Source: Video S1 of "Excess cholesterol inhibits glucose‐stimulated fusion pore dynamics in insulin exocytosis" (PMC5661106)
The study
The authors use live total internal reflection fluorescence microscopy (TIRFM) of cultured MIN6 insulinoma (beta) cells to follow exocytosis of single insulin granules, and test how membrane cholesterol affects it.

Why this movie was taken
It is the sample recording of the basic assay, showing two cells; no cholesterol treatment is mentioned for it. Cells transiently express VAMP2-pHluorin, a granule membrane protein with a pH-sensitive GFP on its luminal side: dark in the acidic granule, fluorescent when the lumen meets neutral extracellular buffer. Single grey channel. TIRFM shows only about the bottom 100 nm of the cell, at the plasma membrane. Cells were starved in 2 mM glucose for 2 h, then stimulated with 20 mM glucose at 37°C; whether glucose addition falls within this clip is not stated. Frames were collected at 5 Hz (0.2 s apart), played at 30 frames per second. No clock or scale bar; the paper's pixel size is about 189 nm, if the clip was not rescaled. The video is highly compressed.

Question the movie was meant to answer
How does the VAMP2-pHluorin signal at the cell surface behave over time in glucose-stimulated cells, and where and for how long do any changes occur?

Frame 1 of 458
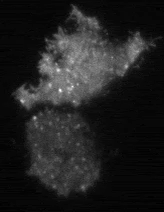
Two MIN6 beta cells lie pressed to the glass, and VAMP2-pHluorin marks the part of their basal membrane within about 100 nm of it. VAMP2 is the granule's v-SNARE: it zips with syntaxin and SNAP-25 on the plasma membrane to drive fusion. In beta cells generally, glucose metabolism raises ATP, closes KATP channels and depolarises the membrane, and the resulting calcium entry triggers that fusion. A docked granule keeps its acidic lumen and stays dark. When a fusion pore opens, protons escape and pHluorin should light up abruptly at one spot, then fade as VAMP2 spreads into the membrane or is retrieved and re-acidified.

At this moment both cells already carry reporter at neutral pH across their footprints, probably VAMP2 left on the surface by earlier fusion and by overexpression. The upper cell, spread into ragged lobes and fine filopodia-like processes, is brighter than its rounder neighbour, most simply because it expresses more reporter, though closer adhesion could contribute. Both cells also hold bright puncta, the strongest clustered toward the upper cell's border with its neighbour. These could be granules that have just fused, VAMP2 clusters awaiting endocytosis, or less acidic vesicles; one frame cannot separate them, but their persistence will help.

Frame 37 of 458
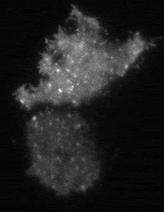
The upper cell releases what is probably its first granule of the clip. About 6.4 s in, a compact VAMP2-pHluorin spot lights up within one frame (0.2 s) on diffuse membrane in the upper part of its footprint, and a second point appears about 1 µm beside it one frame later. By the end, 0.8 s after the flash, the spot has widened from about 0.5 to 1.2 µm (if the clip keeps its 189 nm pixel) while its core dims. A fusion pore neutralising a dark granule explains the abrupt start, and VAMP2 diffusing out into the plasma membrane explains the widening; a shift of membrane toward the glass would not begin as a point. The second point may be a neighbouring granule opening almost together, or VAMP2 leaving unevenly.

Most of the bright puncta behave differently. The strongest ones near the upper cell's border, and many in its neighbour, stay in place and keep most of their signal for these 7 s. VAMP2 that is free to diffuse usually leaves a fusion site within seconds, so these are more likely VAMP2 held in surface clusters or endocytic sites, or in tethered vesicles that are not acidic. A granule that has fused but stays open without releasing its VAMP2 is also possible.

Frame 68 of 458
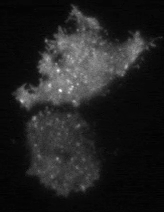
Both cells are releasing single granules, at sites apart from their brightest persistent puncta. In the upper cell, the patch from the flash just before keeps broadening and dimming until it merges with the surrounding membrane over about 2-3 s. The signal summed around the site barely falls in the first 2 s, so VAMP2 is being diluted as it spreads rather than lost.

The neighbour gives an equally clear case. About 3.6 s into this interval, a bright spot rises within 0.4 s in the lower part of its footprint, left of the midline, where only dim membrane had been. Within another second it is a wider, fainter haze, and by the end its core has nearly gone. The fast rise fits a fusion pore neutralising the granule lumen. Re-acidification in place should dim the spot without widening it, whereas here the summed signal around the site is kept and the neighbour's whole footprint steps up by about the same amount. The granule has therefore added its VAMP2 to the surface pool.

About 0.6 s after that flash the upper cell shows a weaker spot in its upper right part, which gains a faint halo over about 1 s and is probably a smaller fusion. The strongest older puncta remain fixed throughout, so they are probably not part of this rapid release cycle.

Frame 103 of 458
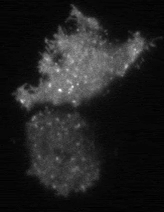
Release stays sparse over these 7 s, and the reporter across both footprints stays level. That fits granules fusing one at a time, each adding little VAMP2 to a large surface pool, rather than a synchronous burst.

The neighbour probably opens another granule just before the end. In the lower half of its footprint, right of the midline, a patch of VAMP2-pHluorin brightens abruptly within 0.2-0.4 s beside a faint older punctum and already looks broader than a point at the last frame. A pore opening with fast VAMP2 escape would do this, though the older punctum close by means that continued spreading is needed to settle it.

A compact spot also brightens in the upper cell's outstretched lobe over the last 1.2 s, away from the persistent cluster. A fusion pore neutralising a granule could look like this at first, but it has not spread, so a VAMP2 cluster or a non-acidic vesicle nearing the glass fits as well.

Most older puncta stay fixed, including the brightest. One left of the upper cell's centre dims without widening, which could mean slow VAMP2 loss, internalisation with re-acidification, or movement away from the glass.

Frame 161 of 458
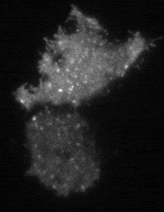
The neighbour completes a small granule fusion at the start of these 11-12 s. The patch in the lower half of its footprint loses its bright core over about 1 s while a faint halo around it rises and then lingers for 2 s or more, and the older punctum beside it stays. Widening with dimming fits VAMP2 escaping into the plasma membrane.

The compact spot in the upper cell's outstretched lobe ends differently. It holds for about 0.6 s and then disappears within 0.4 s, leaving no extra signal around it. VAMP2 freed at a fusion site should linger as a patch, so a non-acidic vesicle leaving the evanescent field, or rapid re-acidification, fits better.

The neighbour's bright spot near the middle of its footprint holds for about 6 s, weakens, briefly recovers, then fades into the background without an obvious halo. A VAMP2 cluster internalised and re-acidified would do this, but so would a vesicle leaving the evanescent field. At the neighbour's upper left edge, an existing punctum brightens, dims and brightens again, which suggests a vesicle moving toward and away from the glass, or possibly a reopening pore, more than a single full fusion.

The total surface reporter of both cells stays level and the upper cell's brightest border cluster stays fixed, so little VAMP2 is being added.

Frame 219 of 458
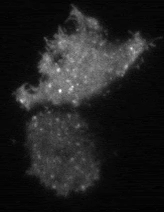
The neighbour releases a granule about 6 s into this interval of 11.6 s. In the upper part of its footprint, left of the midline, a compact VAMP2-pHluorin spot appears within 0.2-0.4 s, loses its core within about 0.8 s and leaves a halo more than twice as wide, which fades over the next few seconds. Abrupt brightening followed by widening with dimming fits a fusion pore opening and VAMP2 diffusing into the plasma membrane.

The upper cell's outstretched lobe shows only compact flickers. A spot about 2 s in lasts less than 1 s and goes without a halo; another appears near the tip within the last 2 s or so. Spots that switch on and off without spreading look more like non-acidic vesicles or clusters moving relative to the glass than full fusions, but the latest one is still present and undecided.

The upper cell's brightest punctum persists throughout but changes from elongated to rounder, with a slight shift, so it may be several VAMP2-carrying vesicles or clusters rearranging while tethered. The neighbour's upper left punctum dims and partly recovers more than once, which still favours vesicle movement in depth over one full fusion. Neither cell's surface pool clearly builds up.

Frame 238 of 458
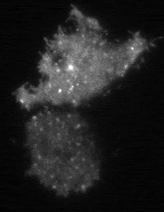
The upper cell has just begun a large granule fusion. A patch of diffuse membrane left of its centre becomes the brightest spot on either cell within the last two frames (0.2-0.4 s). Nothing comparable was visible at this place one frame earlier, as expected if an acidic granule sat dark at the membrane until its fusion pore opened and protons escaped. A non-acidic vesicle arriving from deeper in the cell could also brighten, but this suddenness and strength make fusion much more likely. The core is already at the top of the recorded range, so its true brightness is unknown, and it has a soft skirt, perhaps VAMP2 starting to leave the site.

A weaker compact spot was present within about 1 µm of this site for the first 2 s and faded about 1 s before the flash without a halo. It may be an unrelated cluster, or a vesicle moving near the glass.

The spot near the tip of the outstretched lobe persists for all 3.8 s without widening, as a VAMP2 cluster or tethered non-acidic vesicle would. An older punctum near the flash dims gradually without a halo, while the border cluster persists. The other cell shows no clear release, so fusion remains local and unsynchronised.

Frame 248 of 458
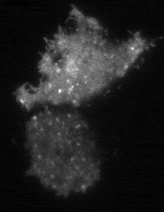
The upper cell's bright new spot now behaves as granule fusion with release of VAMP2 into the plasma membrane, the largest example so far. Within about 0.4 s a broad halo grows around the bright core. The core stays near its peak for about 0.8 s while the VAMP2-pHluorin summed around the site rises by more than half, then falls to about half by 1.4 s, leaving a patch about twice the original width that is still dimming at 2 s. VAMP2 leaving through an open pore and diffusing sideways explains widening and dimming together; re-acidification in place, or a vesicle backing away from the glass, would not. The rising total could mean that VAMP2 moves from the granule wall, which reaches up out of the strongest illumination, down into the flat plasma membrane, or that a second granule fuses at the same place.

Nearby puncta stay sharp and bright, so a general change in focus or adhesion is unlikely. The patch spreads unevenly, with small brighter points inside it, so VAMP2 may be slowed by the cortical cytoskeleton or caught in clusters, although uneven membrane contact could look similar. VAMP2's escape does not itself show insulin release, or whether the granule collapsed fully.

The lobe-tip spot persists, and the neighbour shows no clear release.

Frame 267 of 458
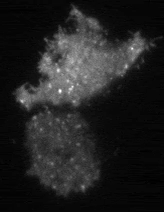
The upper cell finishes dispersing the VAMP2 from its large fusion event into the plasma membrane. The patch left of its centre keeps dimming and loses its edge over the first 2 s or so, and about 6 s after the flash only a thin excess remains, spread over several micrometres. The total carried by that wide, faint patch is about the same as soon after the flash, and the whole footprint keeps the step up it took then. Dilution by diffusion therefore explains the fading, with no sign that endocytosis removes much of this VAMP2 within 6 s.

The small brighter points within the patch also fade, and no lasting punctum marks the site. Any trapping in clusters was therefore brief, and most visible VAMP2 did not stay together as a retained granule would hold it.

The neighbour may release a small granule about 2 s in. A faint existing punctum left of its midline flares for 0.4-0.6 s and returns to its former level, leaving a slight halo. A granule fusing beside it would do this; a vesicle dipping toward the glass would brighten without the halo, which is weak here.

The lobe-tip spot and border cluster persist, further separating them from this release cycle. The neighbour's fluctuating upper left punctum weakens without a halo.

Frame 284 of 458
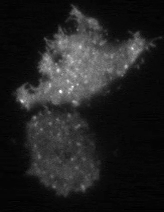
Both cells open a granule in these 3.4 s. In the neighbour, about 1.2 s in, a compact VAMP2-pHluorin spot appears within one frame (0.2 s) in the lower half of its footprint, on membrane that had been dim. It softens within about 0.6 s, and by about 1.4-2 s it has become a wide, faint patch that still lingers at the end. Abrupt loss of luminal acidity followed by widening with dimming fits a granule fusing and letting its VAMP2 spread.

In the upper cell, a second spot lights up about 1 s before the end, high in its footprint and well away from both the persistent cluster and the earlier large event. It peaks over 0.4-0.6 s, then starts to dim while its width roughly doubles and a faint halo begins to form. That is the order expected of pore opening and VAMP2 escape, and makes fusion likely. It is weaker than the large flash, perhaps because the granule carried less reporter.

A neighbouring-cell punctum in the lower left fades over the first 1 s without visible spreading, which suits internalisation with re-acidification or withdrawal from the glass better than VAMP2 dispersal. The brightest border puncta stay in place and the lobe-tip spot persists. Release in the two cells stays local rather than synchronous.

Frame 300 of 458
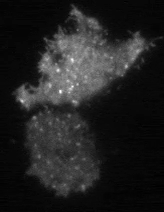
The upper cell completes the small fusion high in its footprint. Over the first 1 s the VAMP2-pHluorin core dims while a halo grows around it to about twice the earlier width, and the signal summed around the site is kept, so VAMP2 is escaping into the plasma membrane rather than being withdrawn or re-acidified. A fainter spot near the upper cell's left edge does much the same and is probably another small fusion.

A third spot, left of the upper cell's centre, behaves differently. It brightens gradually from about 1 s into the interval, on membrane with only weak mottled signal before, and becomes one of the cell's strongest spots by 1.6 s. It then stays compact for more than 1 s, dimming slightly, and no halo forms around it. If a granule has fused here it is keeping its VAMP2, perhaps behind a narrow pore or in a cluster; a non-acidic vesicle moving closer to the glass gives this gradual rise as well.

The lobe-tip spot, steady for about 15 s, disappears over roughly 1 s without spreading, so withdrawal from the glass, or endocytosis with rapid re-acidification, fits better than VAMP2 dispersal. The border cluster persists. At the neighbour's outer edge a patch brightens and widens slowly, without a flash, so closer membrane contact is as likely as release.

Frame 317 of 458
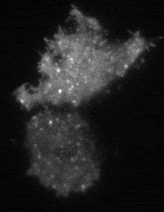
The neighbouring cell has probably just opened a granule's fusion pore. In the upper left of its footprint, a compact VAMP2-pHluorin spot becomes the cell's brightest within one frame (0.2 s), two frames from the end. Abrupt loss of luminal acidity would explain that speed. The spot lies on or very near a faint older punctum, however, so a non-acidic vesicle already there and moving closer to the glass is also possible; a halo over the next second would favour fusion.

In the upper cell, two strong spots left of the centre behave differently. The higher one fades over about 1.2 s into uneven, fainter points without any halo, and from about 1.4-2 s a compact spot brightens again just beside its former place and persists to the end. No VAMP2 is seen leaving, so small clusters rearranging, or tethered vesicles shifting in depth, fit better than two releases. The lower spot stays compact for all 3.4 s, as VAMP2 held in a cluster or vesicle would. The brightest border punctum also persists.

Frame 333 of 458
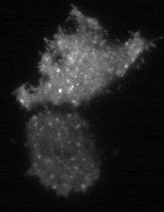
The neighbouring cell's new spot is a granule fusion with VAMP2 escape. Its core holds for about 1 s after the flash while the spot widens, then dims into a haze about three times as wide by 1.8 s and leaves little by the end. A vesicle simply withdrawing or re-acidifying should dim without widening. The slow start suggests that VAMP2 is briefly held, perhaps behind a narrow pore.

The upper cell also fuses a granule, about 1.2 s in, just above and beside the compact spot left of its centre. A bright point of VAMP2-pHluorin appears there within one frame on diffuse membrane, spreads to more than twice its width within 0.6 s and fades into the membrane by about 1.4 s after the flash. The adjacent compact spot stays, so this is a separate granule rather than delayed escape from it. Right of the centre, a weaker spot appears in the first 0.4 s and gains a faint halo as it dims over the next 2 s, probably another small fusion.

In the last second or so, a compact spot appears on the inner edge of the upper cell's outstretched lobe and has not spread, so it is only a candidate. The lower spot left of centre and the border cluster hold their VAMP2 throughout.

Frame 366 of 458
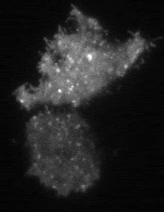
The upper cell has just opened another large granule. A VAMP2-pHluorin spot, first faintly visible one frame (0.2 s) earlier, is now the brightest on either cell, right of the centre and about midway between its top and lower borders, on membrane that had been diffuse for several seconds. The abruptness favours a fusion pore neutralising a dark, acidic granule. The core already has a soft, uneven skirt, like the earlier large event at the same stage, but widening with dimming must still show that VAMP2 is escaping.

The neighbour completed a smaller fusion near the start. In its upper part a spot appears about 0.8 s in, peaks within 0.2-0.4 s, and by 1 s after it appears is a haze three times as wide, which thins over the next few seconds. A brief closer membrane contact would not begin as a point and spread.

About 4.6 s in, a persistent punctum at the upper cell's lower right edge flares within one frame, gains a faint halo over 0.6-0.8 s and settles back. A granule fusing beside it fits, though a vesicle moving in depth could brighten it too.

The compact spot on the outstretched lobe's inner edge is lost within 0.4 s without a halo, so fusion there remains unproven. The border cluster persists.

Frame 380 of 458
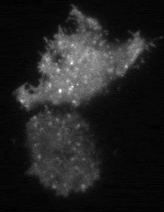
The upper cell's bright spot right of centre is now a clear granule fusion with VAMP2 release. Within 0.4 s the compact core collapses into a broad, dim patch of VAMP2-pHluorin. The patch keeps spreading and fading until it is barely distinguishable from the surrounding membrane at about 2.4 s, but most of its summed signal is still there, thinly spread. Widening with dimming again argues against re-acidification or withdrawal. The core empties faster than in the earlier large event left of centre, where it stayed near its peak for about 0.8 s, perhaps because this pore widened sooner or less VAMP2 was held back. No punctum remains at the site.

Another candidate opens left of centre in the last 0.4 s: a compact, bright spot on mottled membrane close to earlier activity there. Fusion sites may recur there, but until it spreads, a nearby VAMP2 vesicle moving closer remains possible. A weaker spot high in the footprint stays compact for over 1 s, more like a cluster or tethered vesicle. The border cluster persists. The neighbour shows no clear release, although a faint spot brightens in its middle in the very last frame.

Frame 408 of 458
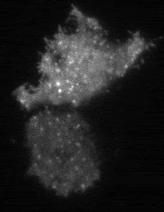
The upper cell probably opens another granule at the end of this 5.6 s interval, this time close beside its brightest persistent border punctum. In the last two frames (0.2-0.4 s), a strong VAMP2-pHluorin spot with a slight soft skirt appears where the membrane was diffuse. The border punctum itself hardly changes, so this looks like a separate granule losing its acidity rather than a rearrangement of the cluster. If it now widens and dims, fusion can occur close to these stable structures.

The neighbour releases a small granule at the start of the interval. A weak spot right of the midline, near the middle of its footprint, peaks by 0.2 s, and over about 1 s its core fades while a halo rises around it and then thins over a few seconds. The flash is faint, but widening with dimming fits VAMP2 escape.

The previous candidate left of the upper cell's centre loses its bright core within 1 s, leaving mottled membrane that partly brightens again after about 4 s. No halo forms, so withdrawal or re-acidification fits better than VAMP2 escape. The weaker spot high in the footprint fades by about 3 s without spreading. The lower spot left of centre keeps its VAMP2.

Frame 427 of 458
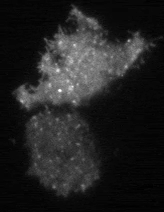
The upper cell completes the granule fusion beside its brightest border punctum. The compact VAMP2-pHluorin core is mostly lost within 0.6-0.8 s, leaving a broad, uneven patch that fades into the surrounding membrane over the next 2 s or so. This fits VAMP2 escaping through an open pore and diffusing away. The border punctum, only about 1.2 µm from the site, keeps its position and shows no visible gain. Release can therefore occur close to these stable structures, and most of the freed VAMP2 does not visibly accumulate in this one.

About 3 s in, a smaller flash appears within one frame where the cell narrows toward its outstretched lobe, loses its core within about 0.8 s and leaves a faint halo. It is probably another fusion. A compact spot left of centre appears half a second earlier and fades over about 1 s with hardly any halo, so it stays undecided.

High in the footprint, a compact spot appears by 0.6 s, dims, then returns by 1.8 s and stays sharp, dimming somewhat by the end. A tethered, non-acidic vesicle moving in depth fits better than full fusion, although a flickering pore is possible. A new spot near the outstretched lobe's tip also persists for over 2 s without spreading. The neighbour shows no clear release.

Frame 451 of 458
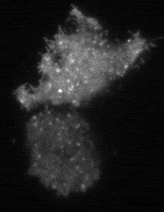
The upper cell probably releases a granule in its uppermost pointed process, far from its earlier sites. About 1 s before the end, VAMP2-pHluorin flares there within 0.2-0.4 s, and over the next 0.8 s the bright point fades while the surrounding process stays brighter than before. VAMP2 escaping into the narrow membrane of the process would do this; brief closer contact with the glass is possible, but the shape of the process does not change.

Left of its centre, VAMP2-pHluorin brightens twice in 4.8 s. A compact spot appears by 0.8 s and is only a faint patch by 1.6 s. A second builds there from about 3 s, peaks near 4 s, then dims by the end. Neither forms a halo, so a tethered, non-acidic vesicle moving in depth, a cluster gathering and dispersing, or a reopening pore explains them better than repeated full fusion.

The spot high in the footprint disappears between 0.8 and 1.6 s without spreading, which favours withdrawal or re-acidification over VAMP2 escape. The lobe-tip spot and border cluster persist, and the neighbour shows no clear release. Neither cell's surface pool grows in this interval.

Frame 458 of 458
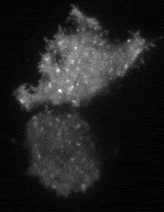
The upper cell ends the recording with one more candidate granule fusion, high in its footprint. A compact VAMP2-pHluorin spot appears by 1.0 s on diffuse membrane and strengthens over the last 0.4 s. A newly opened pore could do this, but the spot has not spread before the clip ends. Earlier spots in this upper region went both ways, some spreading and some vanishing without a halo, so a non-acidic vesicle nearing the glass remains possible.

The repeatedly active site left of centre softens, sharpens again by about 1.0 s and dims slightly, with no net spread. That favours a tethered vesicle, a cluster or a flickering pore there over repeated full fusions. The border cluster persists, and the neighbour shows no clear release.

Over about 92 s, then, both cells released granules one at a time, with VAMP2 dispersing from each site over roughly 2-6 s. The surface pool grew slightly, by about 5% in the upper cell and 3-4% in the neighbour. The upper cell's gain came mostly in steps at its larger fusions, so exocytosis added VAMP2 a little faster than retrieval and bleaching removed it.

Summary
In glucose-stimulated beta cells generally, metabolism closes KATP channels and calcium entry drives SNARE-mediated granule fusion. VAMP2-pHluorin lights up when the pore lets protons escape, then dims as VAMP2 diffuses away or is retrieved and re-acidified.

Both cells started with reporter on their surface and many fixed puncta. Each then made about six clear fusions: the upper cell at about 6, 47, 56, 64, 73 and 81 s, and its dimmer neighbour at about 11, 38, 54, 63, 67 and 76 s. Each began as a compact flash within 0.2-0.4 s, then widened while dimming, the accepted sign of fusion with this reporter [PMC4452347]. About eight weaker flashes with faint halos were probably small fusions too. Other spots appeared and vanished without spreading, so they could be granules that kept their VAMP2, or non-acidic vesicles moving near the glass. Over about 92 s the surface pool grew by about 5% in the upper cell and 3-4% in the neighbour. The large fusions raised it in steps, so exocytosis slightly outpaced retrieval and bleaching.

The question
VAMP2-pHluorin behaves in three ways: a diffuse surface pool that rises slightly, long-lived puncta, and brief local flashes. Clear flashes lose most of their core in about 0.4-2 s and disperse over 2-6 s (for example frames 33-55, 55-77, 237-267, 337-351, 365-386). They occur singly at scattered sites in both cells. After the largest one, the signal summed over the widening patch was still about the same 6 s later, so the fading there was dilution in the membrane, not retrieval. Compact spots last from under 1 s to 15 s and remain ambiguous. The movie cannot show insulin release or link timing to glucose addition. VAMP2 also sits on synaptic-like microvesicles in beta cells [PMC3913683], so the smallest flashes need not be insulin granules. Two cells give no reliable rate.

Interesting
Release seems to speed up. About 5 of the 20 clear or probable fusions fall in the first 47 s and 15 in the remaining 45 s, in both cells. This could be the cells' response to glucose building up, or chance. Confidence is moderate with two cells. Marking the moment of glucose addition and imaging calcium alongside would test it.

The largest fusion held its core near peak for about 0.8 s while its summed signal kept rising; the next largest emptied its core in 0.4-0.8 s. Its pore may have widened slowly, or two granules may have fused at one site. The brightest frames are clipped, so its true peak is unknown. Imaging a luminal cargo such as NPY-mCherry alongside, at higher frame rate, would separate these.

One area left of the upper cell's centre brightens repeatedly from about 58 s, after the large fusion had spread VAMP2 over it. Its compact spots form no halo, although separate full fusions occur within about 1.5 µm. It may be freed VAMP2 gathering into clusters, a flickering pore or a tethered vesicle moving in depth. I am confident of the recurrence, not the cause. Co-imaging clathrin and syntaxin clusters, with brief external acid to test surface exposure, could separate these and identify the brightest border punctum, which lasts the whole recording and is unchanged by a fusion about 1.2 µm away.

